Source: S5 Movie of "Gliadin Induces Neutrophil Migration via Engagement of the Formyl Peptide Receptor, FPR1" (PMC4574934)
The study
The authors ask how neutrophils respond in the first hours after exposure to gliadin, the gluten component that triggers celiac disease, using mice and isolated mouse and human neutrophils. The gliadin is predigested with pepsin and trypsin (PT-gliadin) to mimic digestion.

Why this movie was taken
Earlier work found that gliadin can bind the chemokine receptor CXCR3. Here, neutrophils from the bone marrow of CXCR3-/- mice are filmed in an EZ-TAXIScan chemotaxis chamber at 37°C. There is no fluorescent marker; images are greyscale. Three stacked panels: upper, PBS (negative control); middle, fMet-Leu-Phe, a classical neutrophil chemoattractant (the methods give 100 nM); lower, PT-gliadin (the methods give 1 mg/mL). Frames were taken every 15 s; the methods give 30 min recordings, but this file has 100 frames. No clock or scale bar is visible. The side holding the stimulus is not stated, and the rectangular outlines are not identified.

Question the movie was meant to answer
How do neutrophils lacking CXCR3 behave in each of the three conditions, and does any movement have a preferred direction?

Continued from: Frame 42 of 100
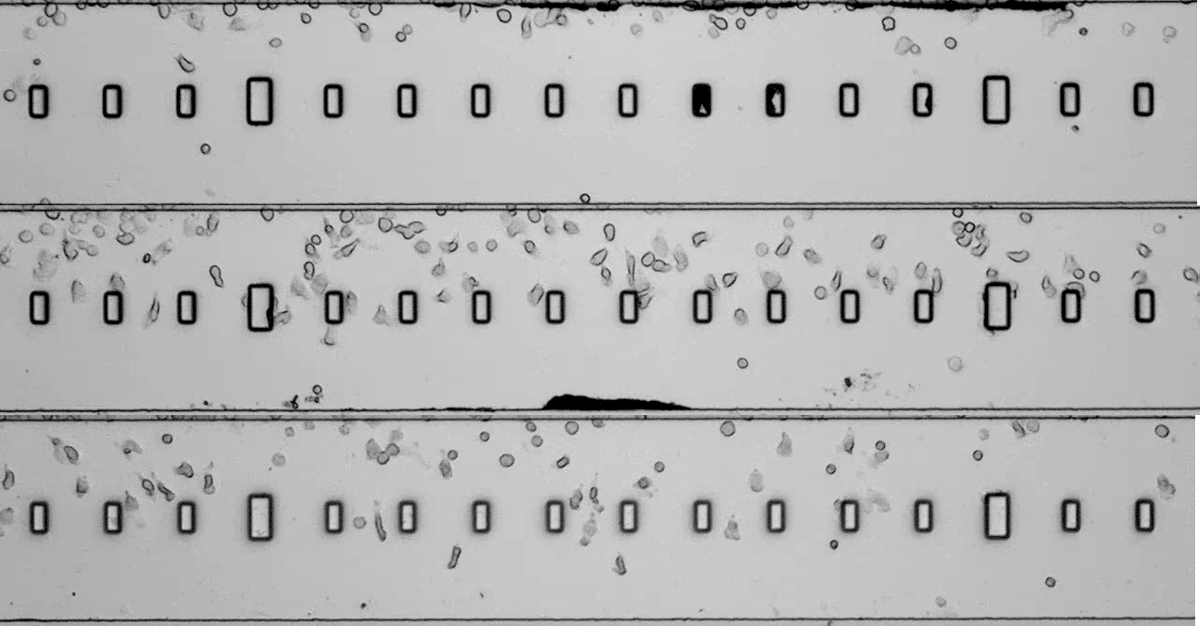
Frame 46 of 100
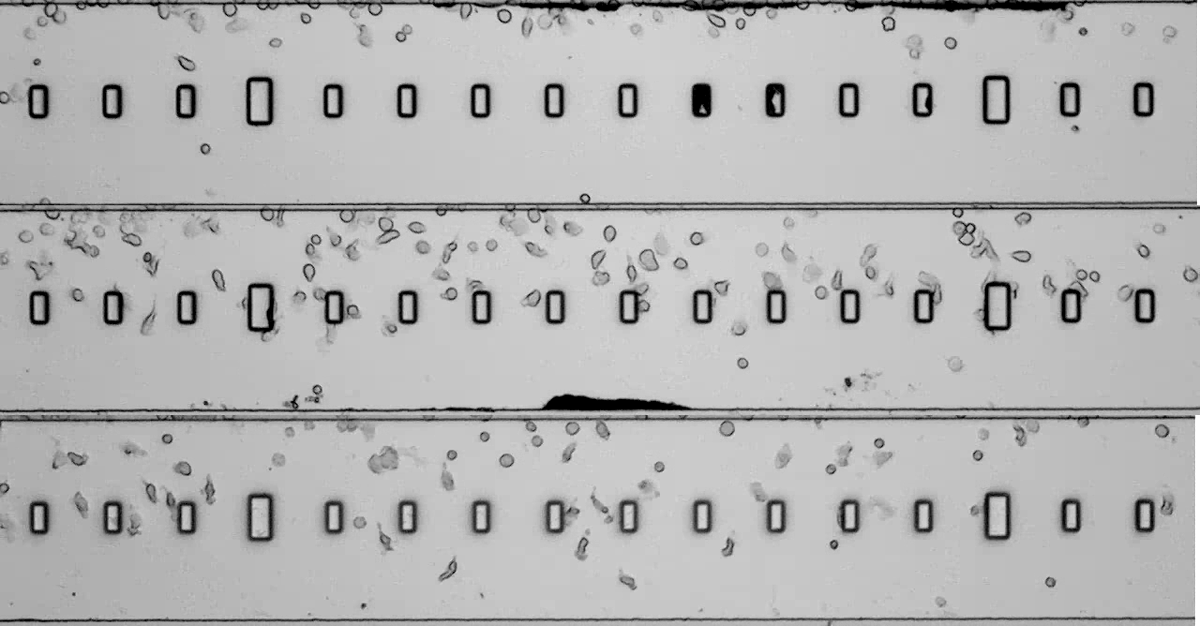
The CXCR3-deficient neutrophils under PT-gliadin now move inward as a broader group, while several in the fMet-Leu-Phe panel stop and round up. The two gliadin leaders each gain about a diameter or more. The cell nearing its rectangle's inner end clears it by nearly two, and others farther along the channel also shift inward. The narrow responder shows how such a step is completed: its body moves ahead on a long tail pointing toward the starting edge, then the tail shortens and the cell compacts, probably by myosin-driven release of rear adhesions. Its round neighbour stays inert.

With fMet-Leu-Phe, at least three pale, spread cells near the row draw into compact discs with little displacement. Pauses between protrusions, weaker adhesion or receptor desensitisation could each explain this. One cell still slips to the inner end of a large rectangle, but the leader remains stalled.

PBS neutrophils barely shift, so spontaneous crawling poorly explains the gliadin response; the stimulus side remains unconfirmed.

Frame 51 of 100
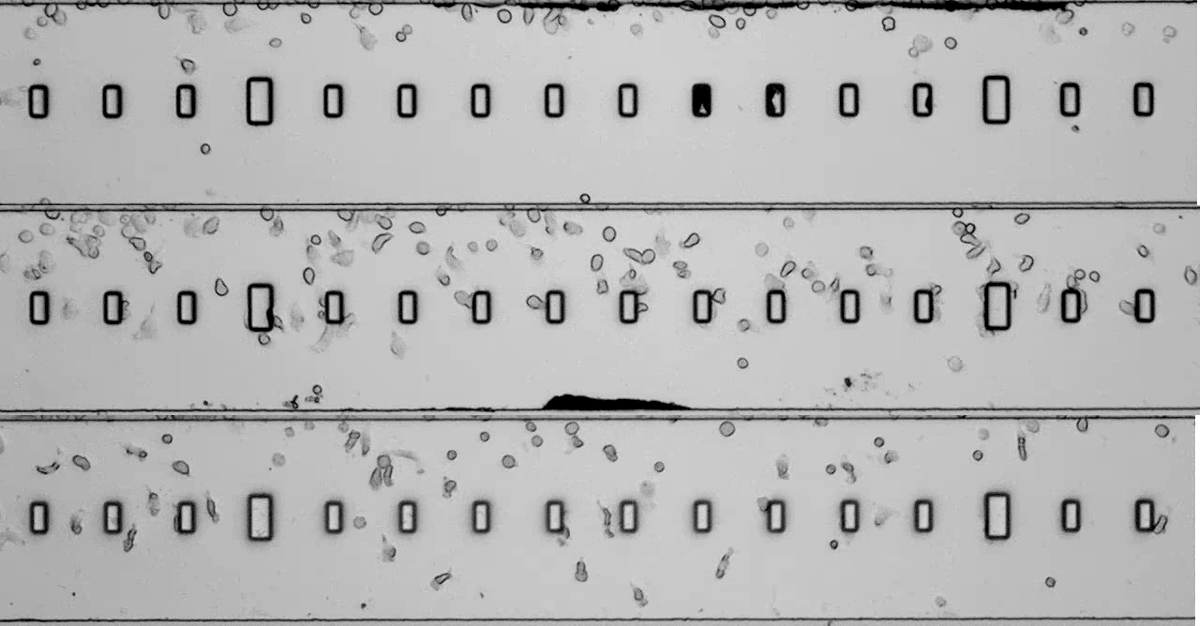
Gliadin-responding CXCR3-deficient neutrophils that had gathered against an inert round cell near the starting edge now break away inward. The group, flattened into a broad pale patch, resolves into at least three touching cells. Two narrow and stretch side by side inward while the round one stays behind. Parallel polarisation after this halt suggests a shared directional cue, although contact between the cells could also align them. Other cells elongate out of the edge behind them, so recruitment continues. Farther in, the leading cells add about a diameter each and another nearly two. A cell beside a rectangle stretches into a beaded form, probably between an advancing front and adhesions not yet released. The round neighbour of the narrow responder remains inert.

With fMet-Leu-Phe, some compact cells re-spread: one flattens as it passes inward beyond the row by over a diameter, and another flattens before pressing against a rectangle. For these cells the rounding looks like a pause between protrusive phases, which weakens lasting desensitisation as an explanation.

PBS neutrophils make only small shape changes and shifts, without crossing the row.

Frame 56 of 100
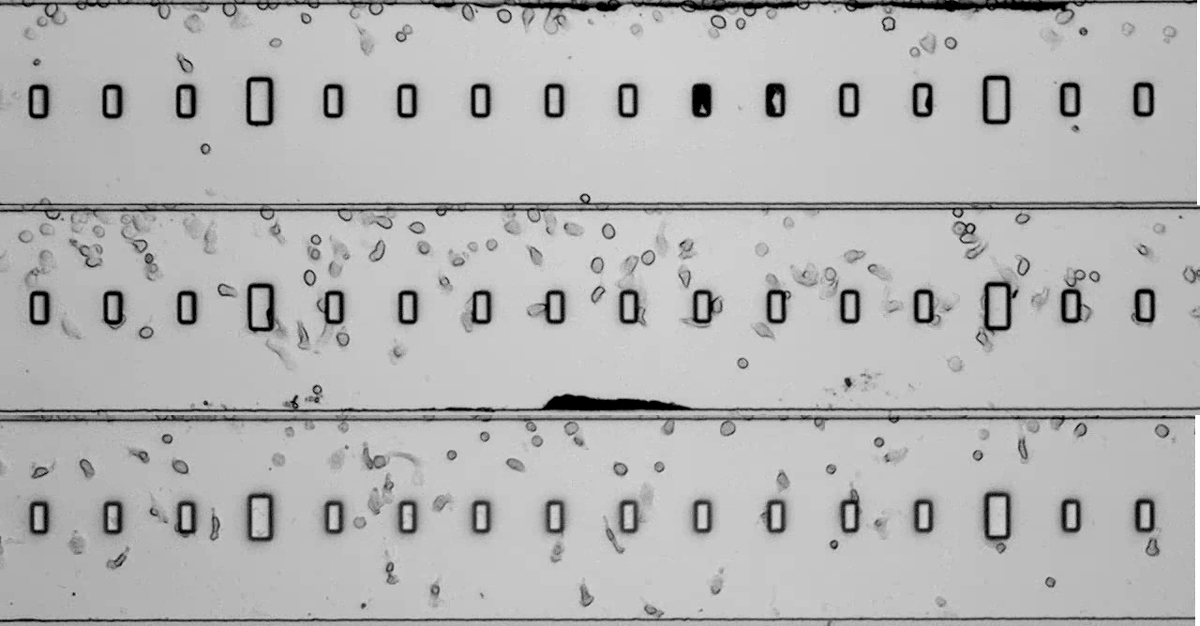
The foremost CXCR3-deficient neutrophils under PT-gliadin have kept their polarity across the channel: one reaches the opposite edge, about 14 min in, and the other leaders gain one to nearly two diameters each, often by shortening a tail behind a compact body. The parallel pair separates. One cell flattens and moves inward by over a diameter, while its narrow partner gains less and their round neighbour stays put. Continued inward travel as they come apart favours a shared cue over contact alone. A following cell stalls against that round neighbour, whereas a compact cell nearby opens into a broad fan and advances about a diameter, probably on a new lamellipod.

With fMet-Leu-Phe, movement is more mixed. At the inner end of the large rectangle a round cell stretches into a long, pale form and moves inward by over a diameter, with others emerging around it, while elsewhere two pale cells compact almost in place and one drifts sideways.

PBS cells barely move. Gliadin's response is therefore sustained and inward-biased without CXCR3, but the unstated stimulus side and one-sided loading still limit the claim of chemotaxis.

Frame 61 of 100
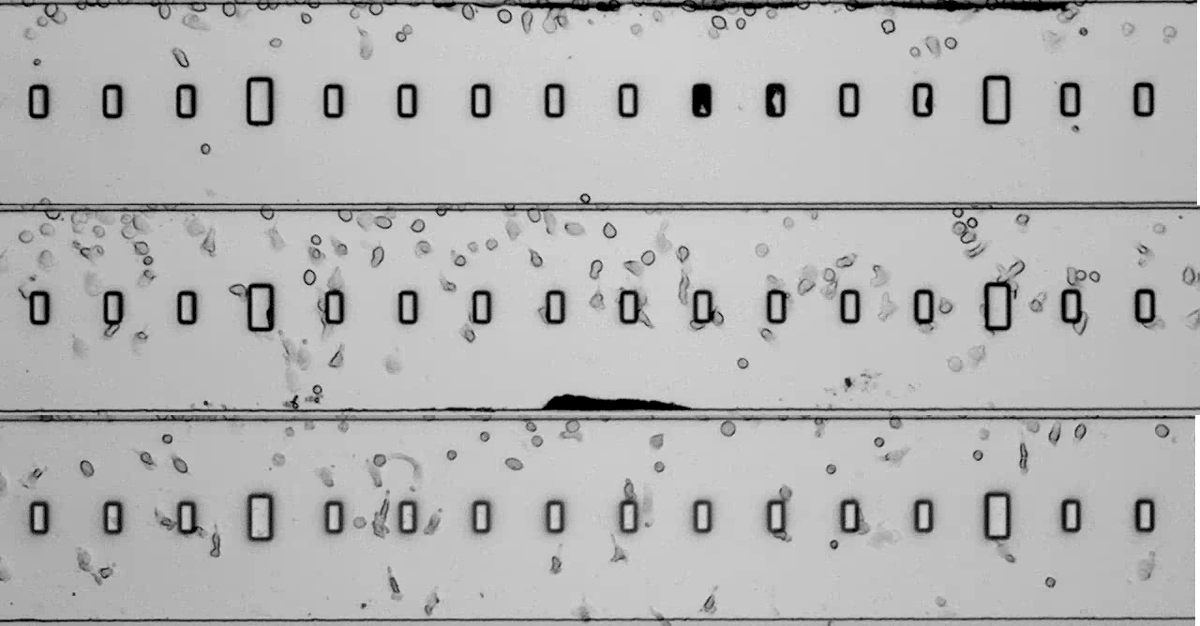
The foremost CXCR3-deficient neutrophils under PT-gliadin have now crossed the channel. At least one that was at the opposite edge is no longer distinguishable inside it, so it probably passed out beneath the edge. Crawling inward to that point, rather than wandering or turning back, strengthens the case for a lasting directional cue. Behind the leaders, the pair that had separated comes together again: the narrow cell closes on the broad one, and they overlap end to end as a long spindle that gains over a diameter past an inert round cell. A round cell also stretches inward onto a rectangle, so recruitment continues after about 15 minutes.

With fMet-Leu-Phe, several cells regain inward progress. The pale, flattened cells beyond the large rectangle gain over a diameter, as does a darker neighbour; the foremost ends little more than a diameter from the opposite edge, after covering nearly two diameters a minute. That argues against general desensitisation. Another cell spreads against the rectangle without passing it.

PBS cells barely shift. The gliadin response therefore exceeds baseline and does not need CXCR3, while the stimulus side is still assumed.

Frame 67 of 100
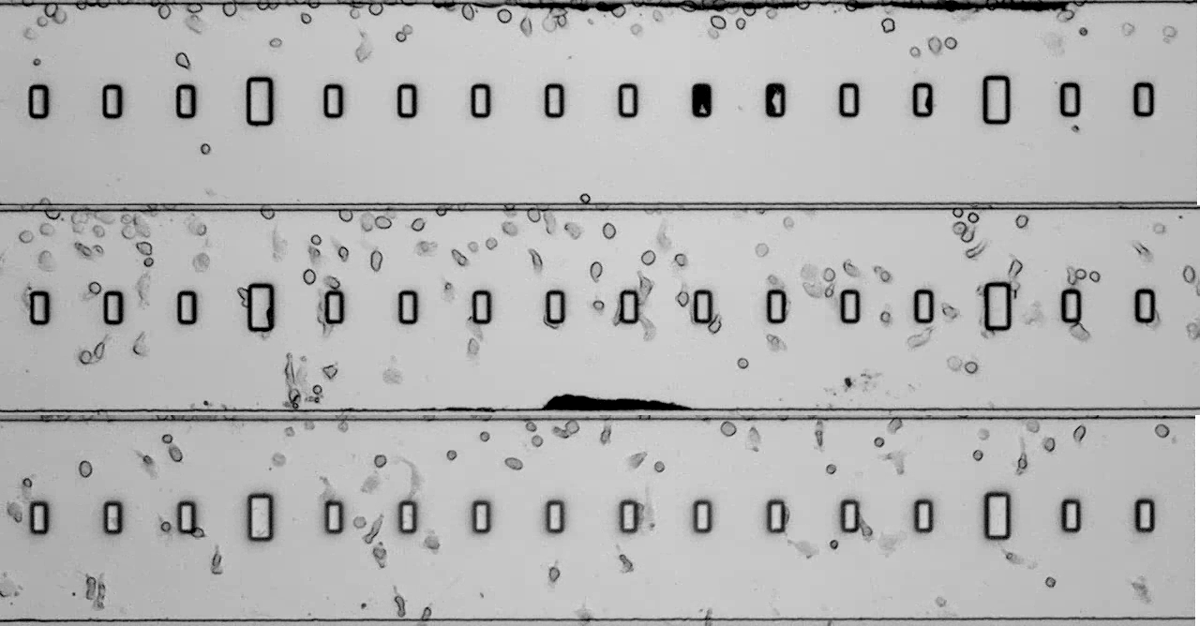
Both stimuli now have CXCR3-deficient neutrophils completing the crossing. Under PT-gliadin, one leader sits at the opposite edge and another that was close to it is no longer visible in the channel, so it probably left beneath the edge. No leader clearly turns back. Behind them, the overlapping pair separates into a compact cell leading and an elongated one following; both move inward past the inert round cell. Near a rectangle, a cell held by a thin beaded strand pulls free and gains roughly a diameter, as expected when traction at the front overcomes rear adhesion or contact with another cell.

With fMet-Leu-Phe, the foremost cell reaches a clump of debris and round cells by the opposite edge, about 16 min in, and rounds up there, while two others trail close behind on short, knobbed tails. Debris may simply stop it, or arrival may end its protrusion. Another cell peels off a rectangle by elongating inward, then compacts, and a broad spread cell past the row gains little.

PBS cells barely move. Migration across the channel thus persists under gliadin without CXCR3, though the stimulus side remains assumed.

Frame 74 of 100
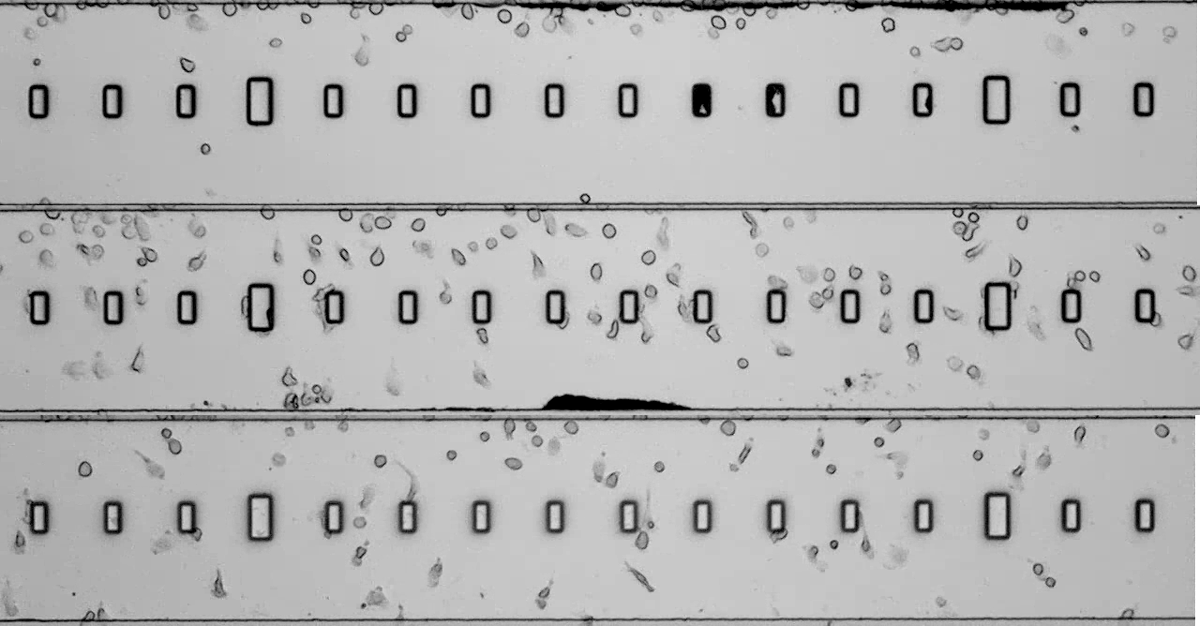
CXCR3-deficient neutrophils under PT-gliadin still cross the channel while new ones follow, so the response is a continuing stream more than one early wave. Two cells travelling side by side reach the opposite edge and begin to slip beneath it, while beyond the row a compact cell gains about one and a half diameters and others, one drawn into a spindle, also move on. Near the starting edge, two elongated cells move inward and converge, and another spreads out behind them. One cell shows the limit: its front lies against a rectangle while its body narrows into a long, arched tail, probably because its rear adhesions release too slowly. Another pale cell narrows and crawls about a diameter towards the inert round neighbour, which stays put.

With fMet-Leu-Phe, at least three cells have now gathered and rounded up at the clump by the opposite edge; trapping by debris or a local signal could hold them. A pale cell gains about two diameters beyond the row, with another emerging from the rectangle behind it. Others barely advance.

PBS neutrophils hardly move. Baseline crawling thus remains too weak to explain gliadin's inward bias, though the stimulus side is assumed.

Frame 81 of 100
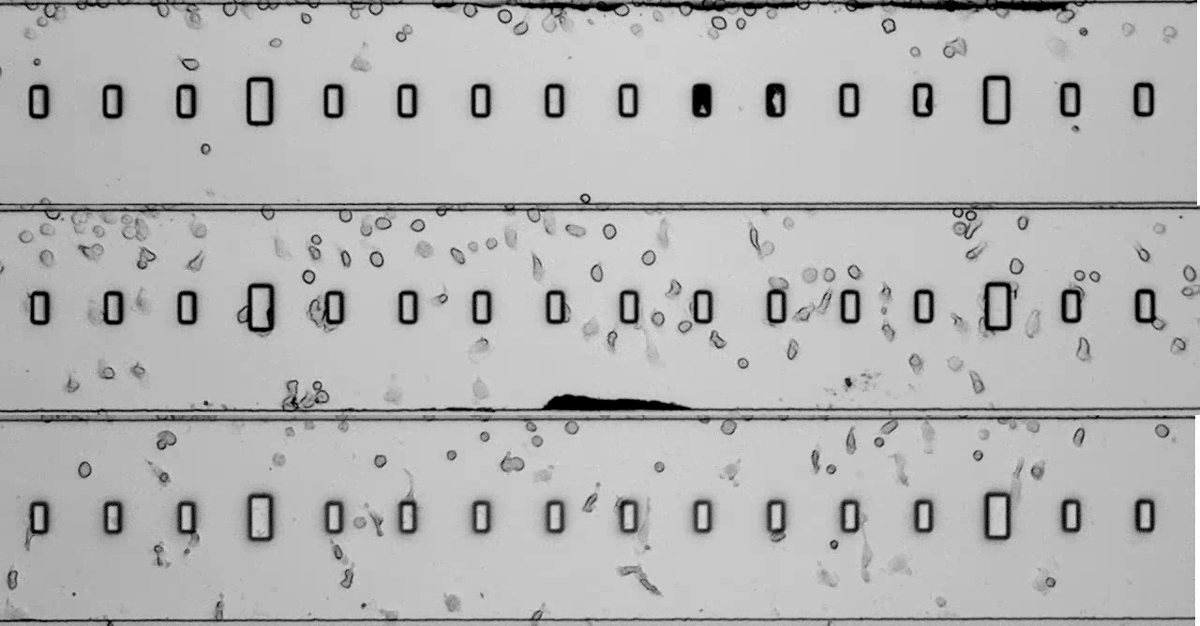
CXCR3-deficient neutrophils under PT-gliadin are still being recruited and still heading inward, about 20 minutes in. A newly emerged cell near the starting edge stretches into a spindle and crawls inward until it meets a stationary oval cell, where it shortens and rounds up against it. Contact has probably halted its protrusion, which would make crowding one reason for uneven progress. A pale, spread neighbour keeps going. The converging pair separates again, both cells still moving inward, so they were not moving as a joined unit. Elsewhere a pale cell narrows to slide past a round one, and a cell leaves its rectangle by over a diameter. The arched tail thins and partly shortens, but remains held there. Some cells near the opposite edge are no longer visible and probably left beneath it.

With fMet-Leu-Phe, two cells beyond the row compact, then re-spread into faint fans with modest inward gains, so protrusion is still cycling.

PBS cells barely move. Gliadin's inward bias is thus still sustained without CXCR3, though the stimulus side remains assumed.

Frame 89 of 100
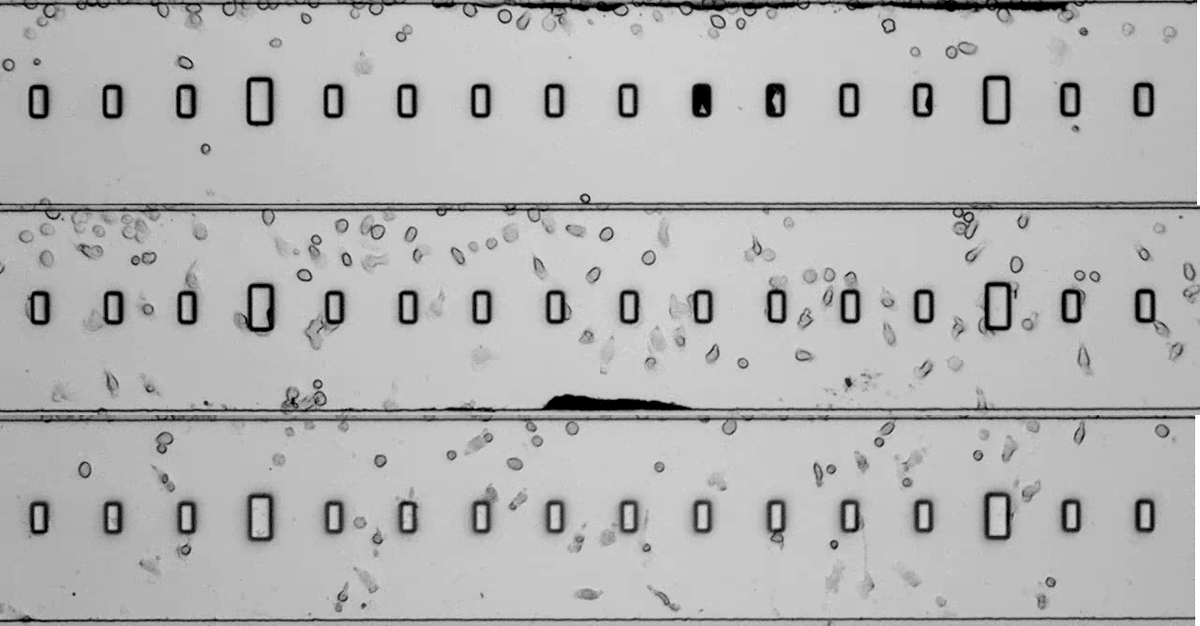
Contact stops a gliadin-responding CXCR3-deficient neutrophil only briefly. The cell that had rounded up against the stationary oval neighbour re-polarises, pulls away on a short trailing tail and crawls two to three diameters inward to the row, almost level with its pale neighbour. The pause I attributed to contact was therefore temporary, and the cell resumed its earlier heading, which suggests the directional cue persists. Another cell spreads inward from the starting edge behind them, so recruitment continues at about 22 minutes. The long tail beside a rectangle shortens to a stub, as expected if rear adhesions finally release. Two cells clear the row by spreading and then compacting, while the round neighbours stay inert.

With fMet-Leu-Phe, another spread cell reaches the opposite edge, away from the clump, narrows and largely disappears beneath it. Crossing is therefore not confined to the cells that gathered at the debris; others protrude with little gain.

PBS cells again make little progress inward. The stimulus side remains unconfirmed.

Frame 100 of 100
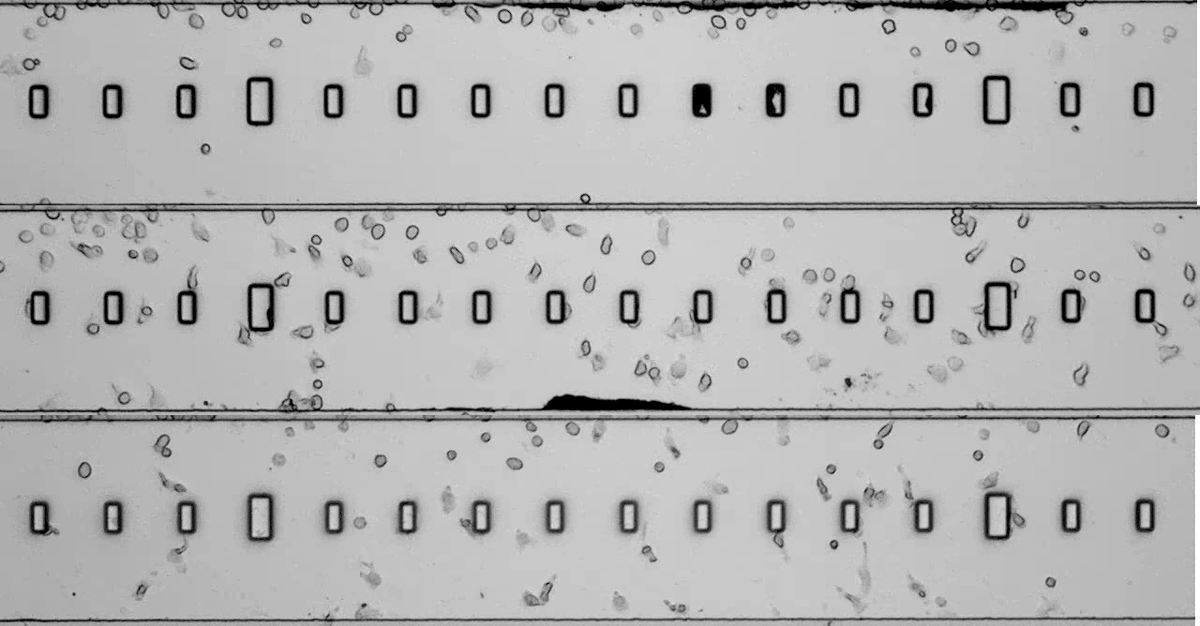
CXCR3-deficient neutrophils are still being recruited by PT-gliadin when the recording ends, at about 25 minutes. Two more polarise at the starting edge, and the first crawls out by roughly one and a half to two diameters within the last minute. Farther in, others keep advancing while repeatedly spreading and compacting, and several near the opposite edge disappear from the channel, probably beneath it. One cell remains caught at a rectangle's inner end, and round cells stay inert, so adhesion and cell state limit who completes the crossing.

With fMet-Leu-Phe, a pale mass beside a rectangle resolves into two cells. One re-spreads and moves inward by about one and a half diameters, while the other compacts almost in place, so neighbours at the same spot differ in progress.

One PBS cell slides sideways, without inward advance by the population. Overall, gliadin elicits sustained, inward-biased migration without CXCR3, so another receptor or a secondary signal must be sufficient. Chemotaxis is the likely reading, but the unstated stimulus side and one-sided start leave stimulated crawling possible.

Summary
Neutrophils polarise when receptor signalling drives actin protrusion at the front and myosin contraction at the rear. At the start, most CXCR3-deficient cells sat along one edge of each channel. With fMet-Leu-Phe, many spread and moved inward within 2 min. The first reached the row of rectangles by about 4–5 min and many by about 10 min. Progress beyond it was uneven, as cells rounded up and re-spread, but the foremost reached the far edge by about 16 min, where several gathered at a clump of debris and round cells.

With PT-gliadin, shape change became clear by about 3 min and inward crawling by 4–6 min. Leaders passed the row at about 9 min and reached the far edge by about 14 min, where some disappeared, probably beneath it. New cells were still leaving the starting edge at about 25 min, while some round cells never moved.

PBS cells mostly shifted slightly near their starting edge. A few crawled, one reaching the row by about 6 min, without advancing as a population.

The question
CXCR3-deficient neutrophils migrate under both stimuli and very little in PBS. Of one-minute moves made beyond the row with either stimulus, roughly 70–90% point inward and about one in twenty points back; PBS cells midway to the row move inward, sideways and back. Round cells and debris stay fixed, so flow does not explain the travel. CXCR3 is therefore not required for gliadin-induced migration in these cells, although it might still contribute in wild-type cells, which are not shown here.

The movie answers the motility question clearly and the directional question partly. Frames 1, 26, 42, 67 and 100 show the contrast; frames 38–74 best show persistent travel past the row. Chemotaxis is likely: another EZ-TAXIScan study lines cells up on one side and adds the stimulus opposite [PMC8163758]. However, the stimulus side is unstated here, loading was one-sided and only one recording per condition is shown. In the companion wild-type mouse recording several control cells lie past the row, so baseline varies.

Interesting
1. Gliadin starts cells moving later than fMet-Leu-Phe, yet cells that do migrate cover ground about one and a half times as fast (median net speed), and their leaders arrive slightly earlier. The fastest fMet-Leu-Phe cells are no slower (frames 53–61). Receptor use, gradient shape or dose could differ. I am moderately sure of the contrast but not its cause. Test: track cells across dose series and image the gradients; block formyl peptide, BLT1 and CXCR2 receptors, with endotoxin controls.

2. Round cells remain inert while close neighbours migrate (frames 42–100). Marrow cells may differ in maturity, receptor level, adhesion or viability. I am confident of the difference, but its cause is a guess. Test: live labelling for maturity (CD101, CXCR2) and viability, then compare tracks.

3. Gliadin responders halt at inert neighbours, then resume their heading (frames 42–56 and 81–89), while recruitment continued throughout. This suggests a lasting external cue or polarity memory, perhaps with LTB4 relay, which other work shows amplifies primary chemoattractants [PMC8262914]. I have low confidence from these few cases. Test: reverse or remove the gradient, reduce cell density and block BLT1.

